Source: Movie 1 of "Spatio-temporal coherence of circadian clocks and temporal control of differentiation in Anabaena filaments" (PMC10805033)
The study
The authors follow a clock-controlled gene in single cells of the multicellular filamentous cyanobacterium Anabaena sp. PCC 7120 deprived of combined nitrogen, a condition known to make some vegetative cells differentiate into nitrogen-fixing heterocysts. They ask how the circadian clock and this differentiation relate.

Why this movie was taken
It is the time-lapse companion to the snapshots of a wild-type-background strain carrying PpecB-gfp, a chromosomal reporter of the promoter of pecB (a light-harvesting phycobilisome component). Three panels show the same field: left, phase contrast; middle, red, apparently autofluorescence of photosynthetic pigments; right, green, apparently GFP from PpecB-gfp (panel identities inferred from colour and text). Filaments grow on an agarose pad at 30°C under constant light, except during imaging. The methods give one image every 30 min with a 60x objective. The clock, in hours, starts at 0 h, when filaments were placed under the microscope. No scale bar is visible.

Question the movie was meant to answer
How do reporter signal and pigment autofluorescence behave over time and from cell to cell along filaments without combined nitrogen?

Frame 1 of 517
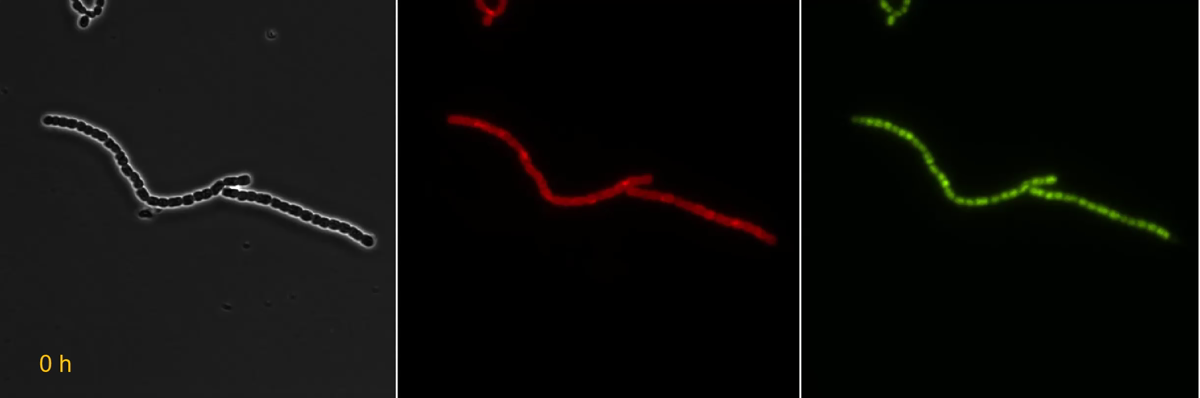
Anabaena is a chain of cells that divides labour. Vegetative cells photosynthesise, harvesting light with phycobilisomes. When combined nitrogen runs out, other work shows that rising 2-oxoglutarate activates NtcA and then HetR, while the diffusible inhibitors PatS and HetN restrict differentiation to roughly every tenth cell. Over about a day, those cells become heterocysts: they build thick, oxygen-limiting envelopes, lose oxygen-evolving photosynthesis and most of their phycobilisome pigment, and trade fixed nitrogen for their neighbours' sugar. Alongside this runs a KaiABC clock that drives daily rhythms in gene expression, including that of pecB, which encodes a phycoerythrocyanin subunit. Under constant light, any rhythm in PpecB-gfp should come from inside the cells, so the movie can test whether it persists as some cells differentiate.

At 0 h the filaments still look vegetative. Pigment autofluorescence runs almost continuously along them, with no clearly pigment-depleted cell, so no mature heterocyst is evident. GFP is present in essentially every cell, showing that the pecB promoter is, or recently was, active throughout; a stable GFP would lag behind promoter shutdown. Its modest cell-to-cell differences probably reflect expression noise, and a single time point cannot reveal clock phase or which cells will differentiate.

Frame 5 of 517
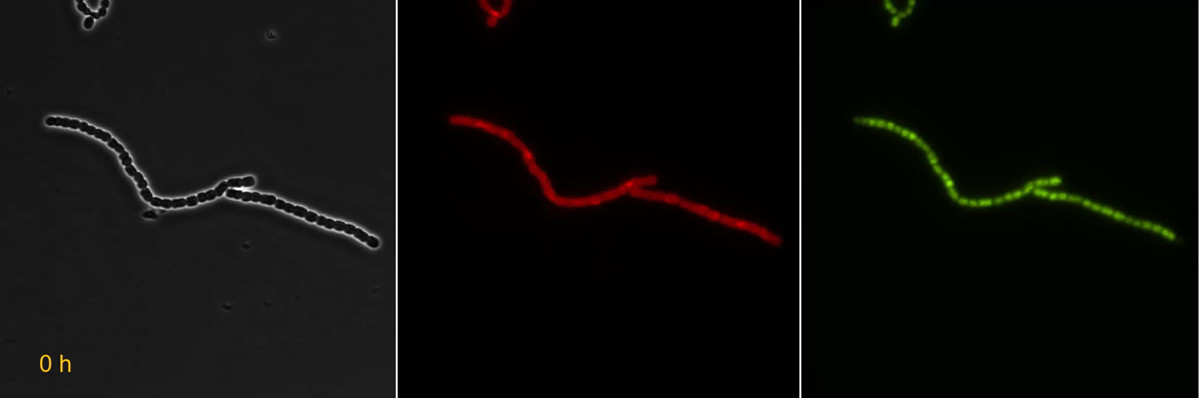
The filaments stay in their vegetative starting state, with no visible step toward differentiation. The clock still reads 0 h, and only one new image, about 30 min, separates the two ends of this interval. Every cell keeps its pigment autofluorescence, and PpecB-gfp keeps essentially the same cell-to-cell pattern, with the same brighter and dimmer neighbours. That persistence suggests the differences reflect real GFP content rather than flicker between images, although it does not show whether promoter activity is steady, since GFP already made would hide a brief change.

The whole field shifts slightly, but the cells do not measurably grow. The long curving filament, which overlaps the free end of a second filament, keeps its length, and no new septum is clear. Nitrogen-stress signalling may already be under way inside the cells, but neither signal reports NtcA or HetR directly, and heterocyst pigment loss or a circadian swing would need many more hours to show.

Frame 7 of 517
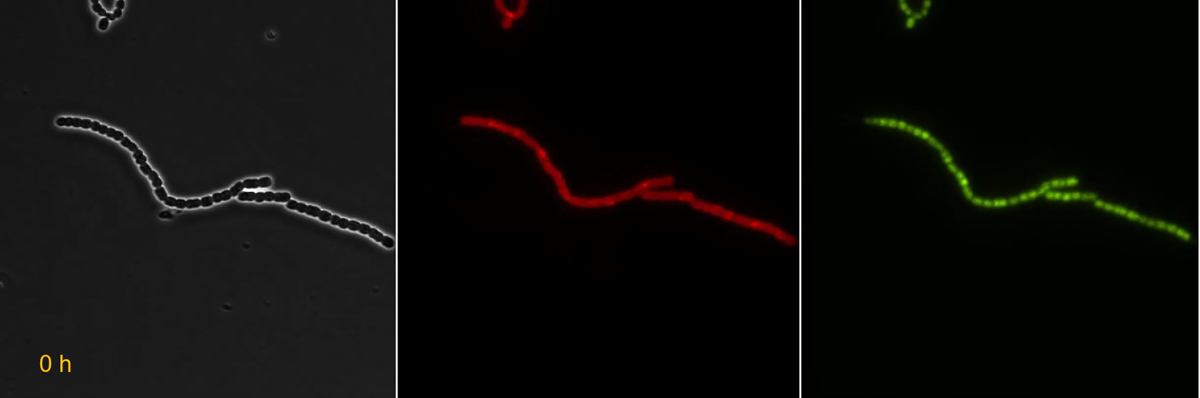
The filaments are probably growing by elongation along their length, and one is yielding mechanically at a cell junction. The longer-curving filament lengthens by roughly 3% without clearly straightening, which fits vegetative cells extending before they divide.

In its overlapping neighbour, a gentle bend about five cells from the overlapping end sharpens into a sideways step, while cells on either side stay aligned with each other. Growth pushing against the adjacent filament or a patch stuck to the agarose could buckle the chain at a weak septum; settling of the pad could do the same. The cells still lie close together, so complete breakage is not established.

Cells at the step keep their pigment autofluorescence and GFP, so this gives no sign of heterocyst differentiation or a change in pecB expression.

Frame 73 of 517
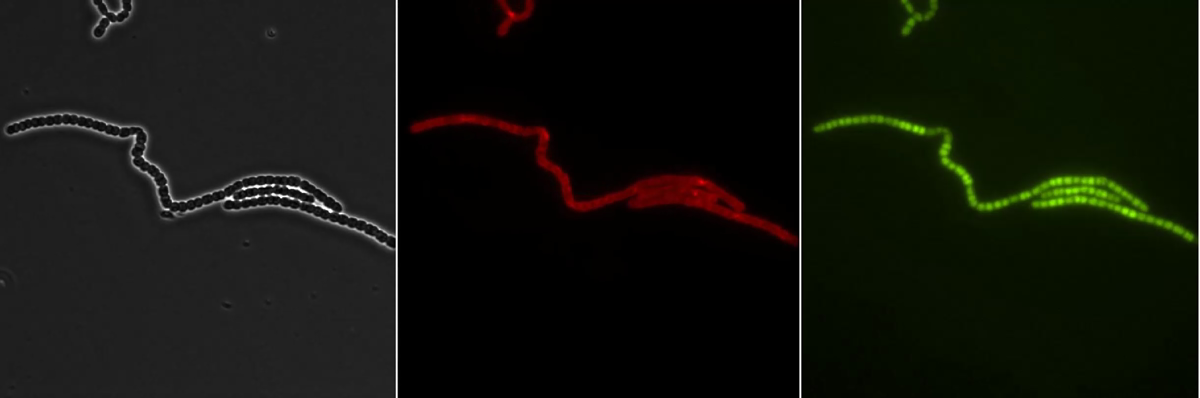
The filaments are growing by elongation and division throughout their length. The long filament has lengthened about 1.6-fold and the short piece beside it nearly 1.8-fold. The junction left unresolved earlier has now separated: the roughly five-cell piece has two free ends, and its former partner has slid past it, leaving three parallel filaments. Fragmentation like this lets both pieces keep growing. The long filament pushes its ends outward but stays nearly fixed at its lower bend, so it buckles into a zigzag, probably because growth outpaces sliding on the agarose. Growth on this scale needs many hours.

PpecB-gfp becomes more even along the filaments, with most cells moving closer to the brightest ones. The brightest cell is displayed at nearly the same level throughout, so the display is probably rescaled to it and does not show a true rise. The background climbs late under that fixed maximum, which hints that GFP overall is weakening against the agarose, as growth would dilute it. A circadian change is possible but unproven. No cell stands out as a pigment-depleted heterocyst, although two spots, at the lower bend and where the long filament nears the bundle, are 10-20% weaker in autofluorescence than the run between them.

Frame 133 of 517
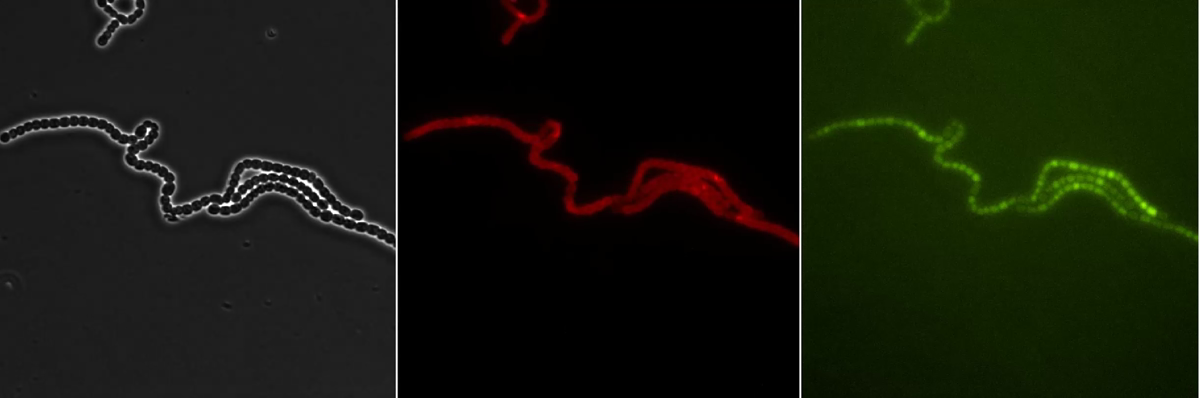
A few cells have begun to differentiate while vegetative growth slows. At the lower bend and where the long filament meets the bundle, pigment autofluorescence falls steadily to about 60% of the vegetative run between them, and GFP to roughly half. A third cell, on one arm of the tight loop, has swollen and is also pigment-poor. Phycobilisome breakdown with pecB turned down would explain all three, so they are probably proheterocysts, although neither envelope nor nitrogenase is reported here.

Growth brakes at the same time. The short middle strand lengthens by about a third, then stops for the last third of the interval, and the outer strand slows while it arches upward. Vegetative cells running short of nitrogen before heterocysts can supply it would do this, though crowding may contribute.

PpecB-gfp falls unevenly: the left arm and tight loop dim most, while the far end of the outer strand, on the same long filament, stays bright. The display is probably rescaled to the brightest cell, so these are relative losses. Because the middle strand dims while it is not lengthening, dilution by growth cannot explain its late loss; reporter turnover, bleaching or renewed expression in the outer strand could. A circadian downswing fits, but one fall does not establish a rhythm.

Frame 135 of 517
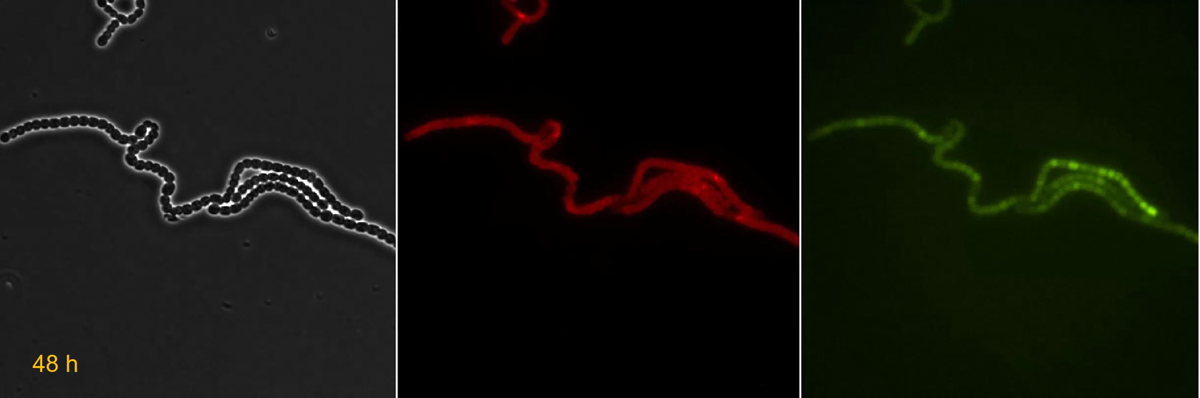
The cells themselves probably changed little here, in a single new image. GFP looks dimmer in most strands and the empty background falls at the same step, but the end of the bundle's outer strand stays as bright as before. Rescaling of the display to those brightest cells would produce this, so the step is not by itself evidence for a sudden shutdown of pecB. What it does suggest is that the outer strand's end is gaining PpecB-gfp relative to the other strands, while the loop and the cells where the strands converge hold little. Local differences in pecB expression are thus real, though their cause is unresolved.

The clock now reads 48 h, confirming a long growth phase, and differentiation is already in progress. The cells at the lower bend and beside the bundle keep only about 60% of their neighbours' pigment autofluorescence, and the swollen loop cell remains pigment-poor. That is later than the day or so usual in liquid culture, but filaments in agar microchambers in other work also showed heterocysts late, at about 60 h (PMC2756587).

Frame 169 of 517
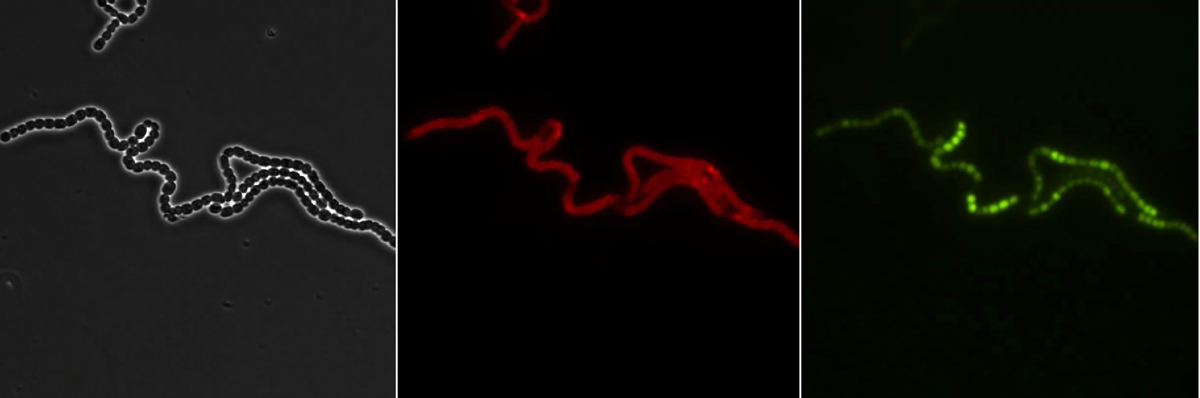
Groups of vegetative cells are switching PpecB-gfp back on, in different stretches at different times, while the differentiating cells between them do not. The bundle's lower strand brightens first, then part of the loop, and then the short run beyond the lower bend. The lower strand has since eased off while that run stays bright. GFP display probably follows the brightest cell, but crossing changes like these cannot come from rescaling alone.

A second rise fits clock-driven expression, with neighbours probably sharing phase through lineage or cell-cell coupling; local nitrogen supply could also contribute. The visible part of the separate upper filament instead fades almost completely, yet keeps its pigment autofluorescence.

The lower-bend site and the site beside the bundle become sharp gaps: their GFP drops to about a tenth of the run between them and their pigment to half or less. The swollen loop cell also stays dark beside the newly bright cells. Since the gaps deepen in both signals at once, they are probably proheterocysts rather than vegetative cells out of phase.

Midway, a rounded, pigment-poor cell separates from the free end of the lower strand and stays behind, so the strand sheds what may be a terminal heterocyst. The run between the two sites lengthens by only a few percent, while the outer strand keeps lifting away.

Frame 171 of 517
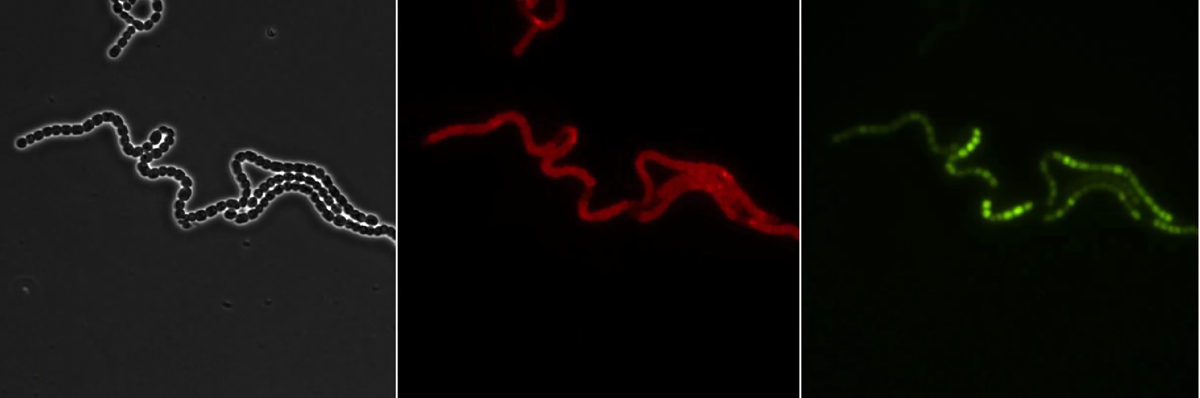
Several cells are part-way through a heterocyst-like change among vegetative neighbours. One site lies at the lower bend and another near where the filament meets the bundle, and between them is a run of only a few cells with strong PpecB-gfp. Both sites hold about a tenth of that run's GFP and half or less of its pigment autofluorescence, although phase contrast shows intact cells in line. The swollen cell on the left loop shows the same combination. Phycobilisome breakdown with pecB off would explain both signals. Tilt out of focus, or a sick cell, is less likely for cells that have lost pigment steadily, but neither heterocyst maturity nor nitrogen fixation is shown.

Over this interval the cells change little. The whole sample shifts together, so this is not gliding. GFP in the middle of the bundle's lower strand fades further while the run past the lower bend stays bright, suggesting that strand is still past its peak, though the background also dims.

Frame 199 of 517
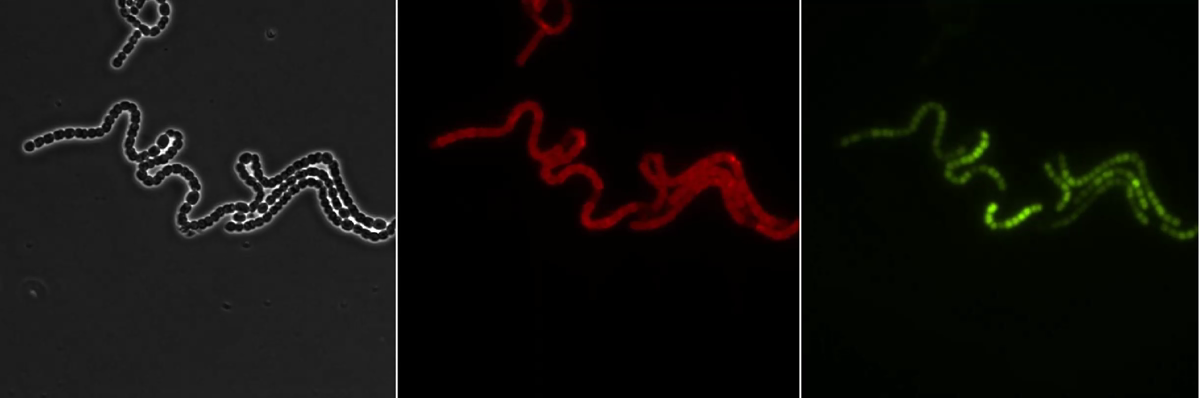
Vegetative growth resumes around cells that hold their differentiating state. The sites at the lower bend and beside the bundle stay weak in pigment autofluorescence and poor in GFP throughout, and they keep the same neighbours even as the filament bends. That makes tilt out of focus less likely and supports committed proheterocysts or heterocysts, though only envelope or nitrogenase markers would show maturity. The run between them, nearly stalled before, now lengthens by about a quarter and keeps strong PpecB-gfp, as expected of vegetative cells still making phycobilisomes. Nitrogen supplied by the new heterocysts could explain this recovery, but nothing here reports it.

Elsewhere, expression keeps shifting locally. The bundle's outer strand loses its lead early, the free-ended part of the lower strand goes on fading, some inner-strand cells are brighter by the end, and the left arm recovers slightly. Staggered clock phases could explain this, but crossing strands, focus and display rescaling also matter.

Elongation keeps compressing the outer strand, which narrows from an open arch and then folds into a closed loop. At its tip a new gap opens, first in GFP and then, more weakly, in pigment, which suggests another cell differentiating there.

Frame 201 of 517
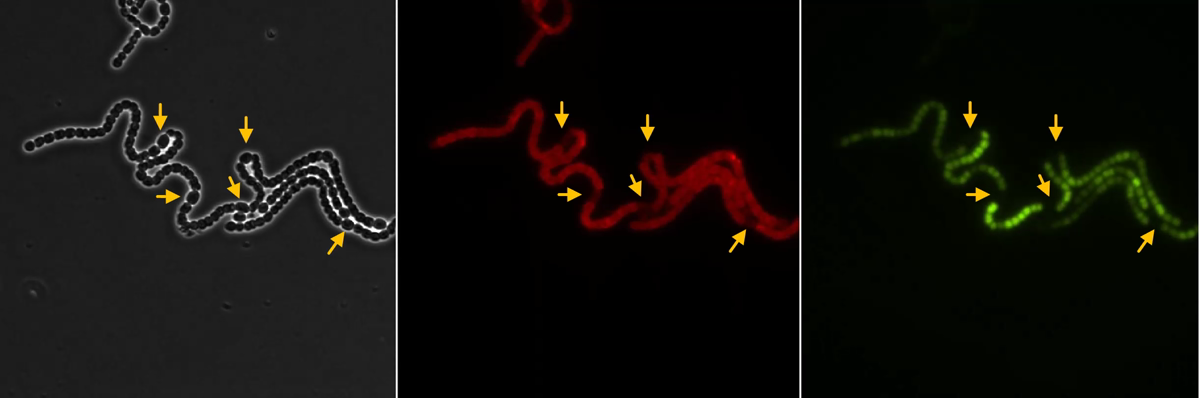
Individual Anabaena cells have taken on a heterocyst-like state within filaments of vegetative cells, but they do not visibly change over this interval. The authors' new arrows pick out five positions: the lower bend, the site beside the bundle, the swollen cell of the left loop, the tip of the outer strand's closed loop, and a site on the bundle's lower strand. At most of them, phase contrast shows an intact, somewhat larger or rounder cell, where pigment autofluorescence is weak and PpecB-gfp is nearly absent beside GFP-positive neighbours. That combination fits cells that have dismantled phycobilisomes and stopped expressing pecB, although the arrows themselves prove neither maturity nor nitrogen fixation.

The closed loop's gap lies between two GFP-positive arms. The fold may form there because the narrow junctions of a differentiating cell bend easily, but this is a guess.

The vegetative run between the lower-bend and bundle sites is several cells long, compatible with inhibitor-based spacing. Unchanged GFP adds nothing about clock phase.

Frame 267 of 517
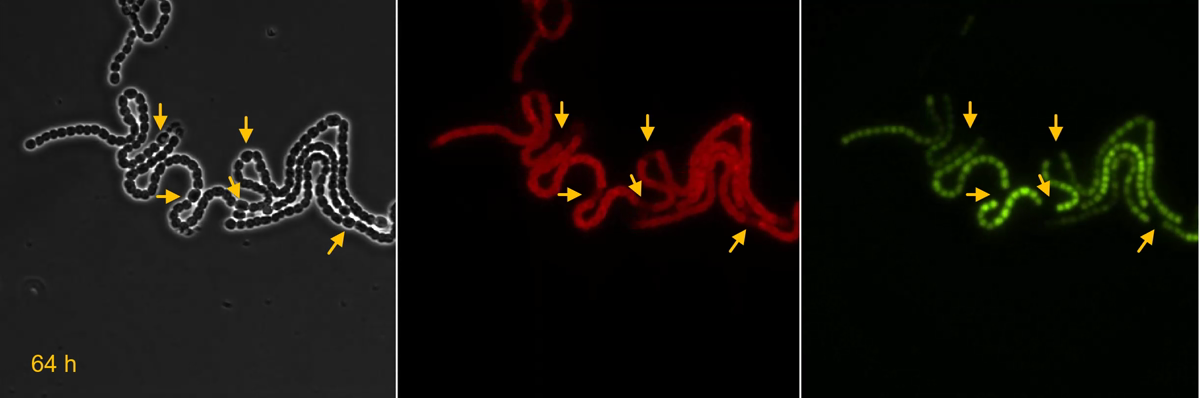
The vegetative cells keep growing while most of the differentiating cells hold their fate. The clock implies about 8 h since the last note. In that time the run between the lower-bend and bundle sites lengthens by more than a third and coils, and the bundle's arch steepens. At both sites and at the arrowed loop tip beside the bundle, weak pigment and GFP gaps persist without being refilled by growth, which strengthens the case for committed, non-dividing heterocysts.

PpecB-gfp shifts between stretches. The left loop's bright cells fade gradually and stay dim, while several bundle strands brighten and become more even along their length. The coiled run dips modestly, then recovers. Opposite trends in one field argue against display scaling alone and fit vegetative stretches that cycle out of step, although growth, focus and nitrogen supply could contribute.

Late in the interval, cells at the left loop die. Within a single image, about three cells at its tip turn to pale ghosts and lose their pigment and GFP, and the swollen arrowed cell beside them becomes mottled and shrinks. Abrupt loss of contents while remnants stay in place fits lysis rather than a clean break at a junction. The loop is left open, with the surviving arm ending in an intact cell. Nothing here shows why they lysed; growth stress at the tight bend is one possibility.

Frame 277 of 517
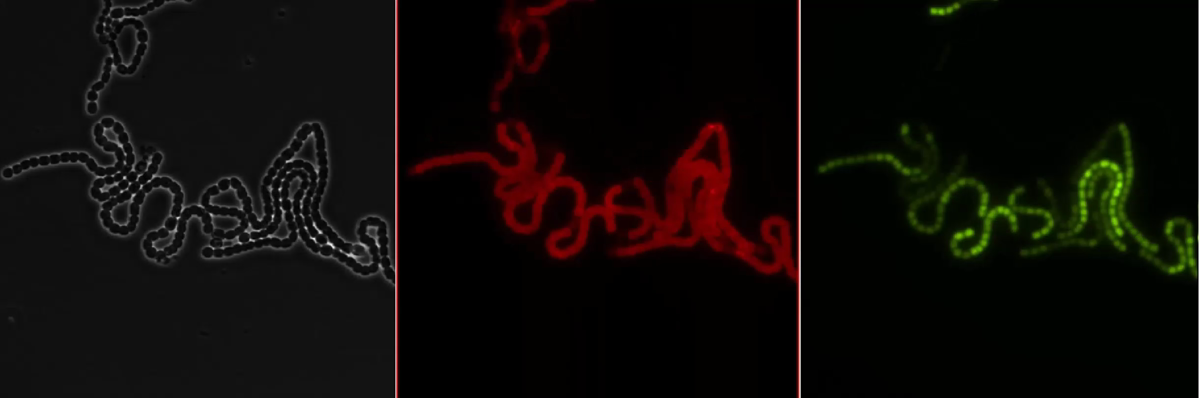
The vegetative stretches keep elongating between cells that stay differentiated. Most frames show little change. Then, in one step as the field is reframed, the bundle's arch is taller, a strand beyond it has folded into a loop, and the run between the lower-bend and bundle sites presses against the neighbouring loop arm. That is a lot for one 30-min image, so hours were probably skipped, although sudden release of growth stress could contribute. The crosslike contact is two strands touching, not a branch: the run still bends and ends at its arrowed site. The small loop's tip also keeps its pigment and GFP gap across intact cells, supporting stable fate. The lysed cells of the left loop remain only as pale remnants, and the rounded cell shed earlier by the lower strand now looks mottled, so it is probably dying too.

PpecB-gfp is now strongest in the inner bundle, while the outer arch has dimmed and the left arm has recovered somewhat. These opposite changes fit out-of-step expression, but focus and scaling changed too. The reframing also reveals bright GFP farther along the upper filament, beyond its faded part.

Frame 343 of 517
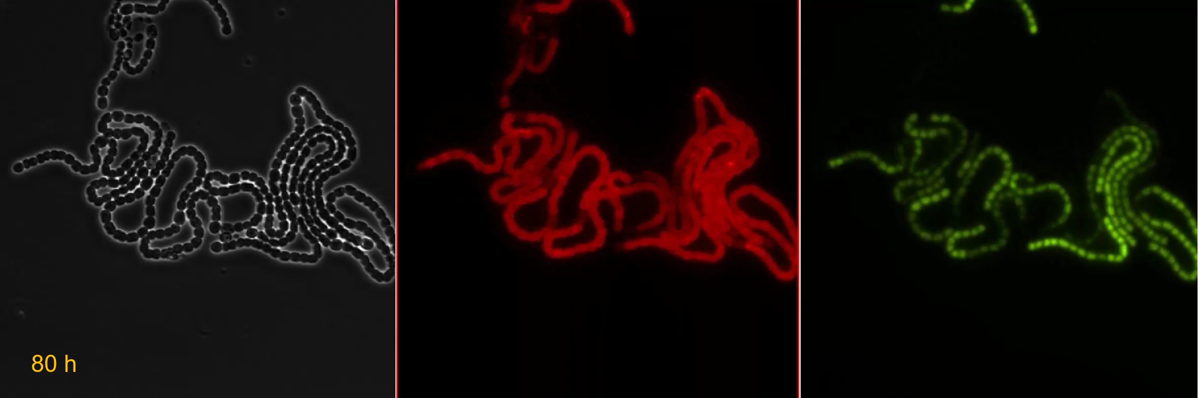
The vegetative stretches keep growing between apparently stable differentiated sites, and PpecB-gfp continues to change strand by strand as the clock reaches 80 h. The bundle's free-ended lower strand goes from faint to among the brightest, while its inner strands peak early and then decline. The left coils dim through the middle of the interval and partly recover near the end. These crossing trends in one field argue against a shared brightness artefact and suggest local circadian cycles out of step, although the cycles are not measured here and nitrogen supply could contribute.

The outer arch's tip loses nearly all GFP yet keeps strong pigment autofluorescence. These cells are probably vegetative, with pecB turned down while existing phycobilisomes persist, unlike the heterocyst-like cells, which lack both signals.

Elongation curls the bundle over and stretches the loop beyond it. Pigment-poor breaks remain around the small loop, but crossing strands hide some cells. The left arm's pigment also becomes uneven, a possible new differentiation site or just defocus.

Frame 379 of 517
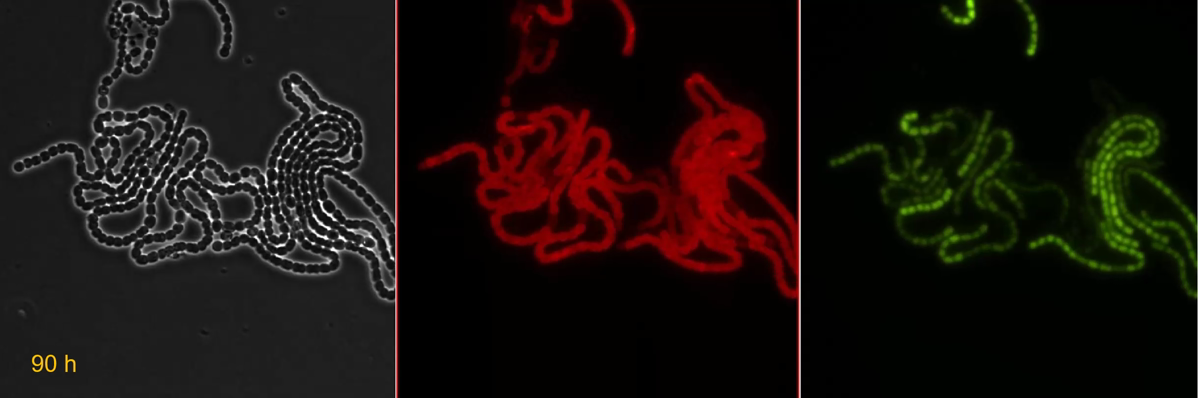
PpecB-gfp is passing its high point in some vegetative stretches while it rises in others. As the clock goes from 80 to 90 h, the arched run linking the left coils to the bundle goes steadily from clear to barely detectable GFP, and the bundle's free-ended lower strand declines from its recent peak. The upper filament's descending end instead becomes the brightest stretch in the field, and a short hooked stretch in the left coils brightens late. Because the display seems to follow the brightest cells, the upper filament's rise would make all other strands appear to dim together midway, so the inner bundle's dip and recovery need not be real. The opposite outcomes that remain support locally timed expression; growth dilutes GFP wherever the promoter quiets.

The arched run already had weak pigment autofluorescence while its GFP was high, and its cells remain intact. Lack of both signals, which I treated as heterocyst-like, is therefore not diagnostic across a multicellular run; nitrogen stress, circadian downswing or focus could contribute.

Elongation draws the outer arch's tip into a hairpin that keeps its pigment despite little GFP, and pushes a free strand end out of the coils.

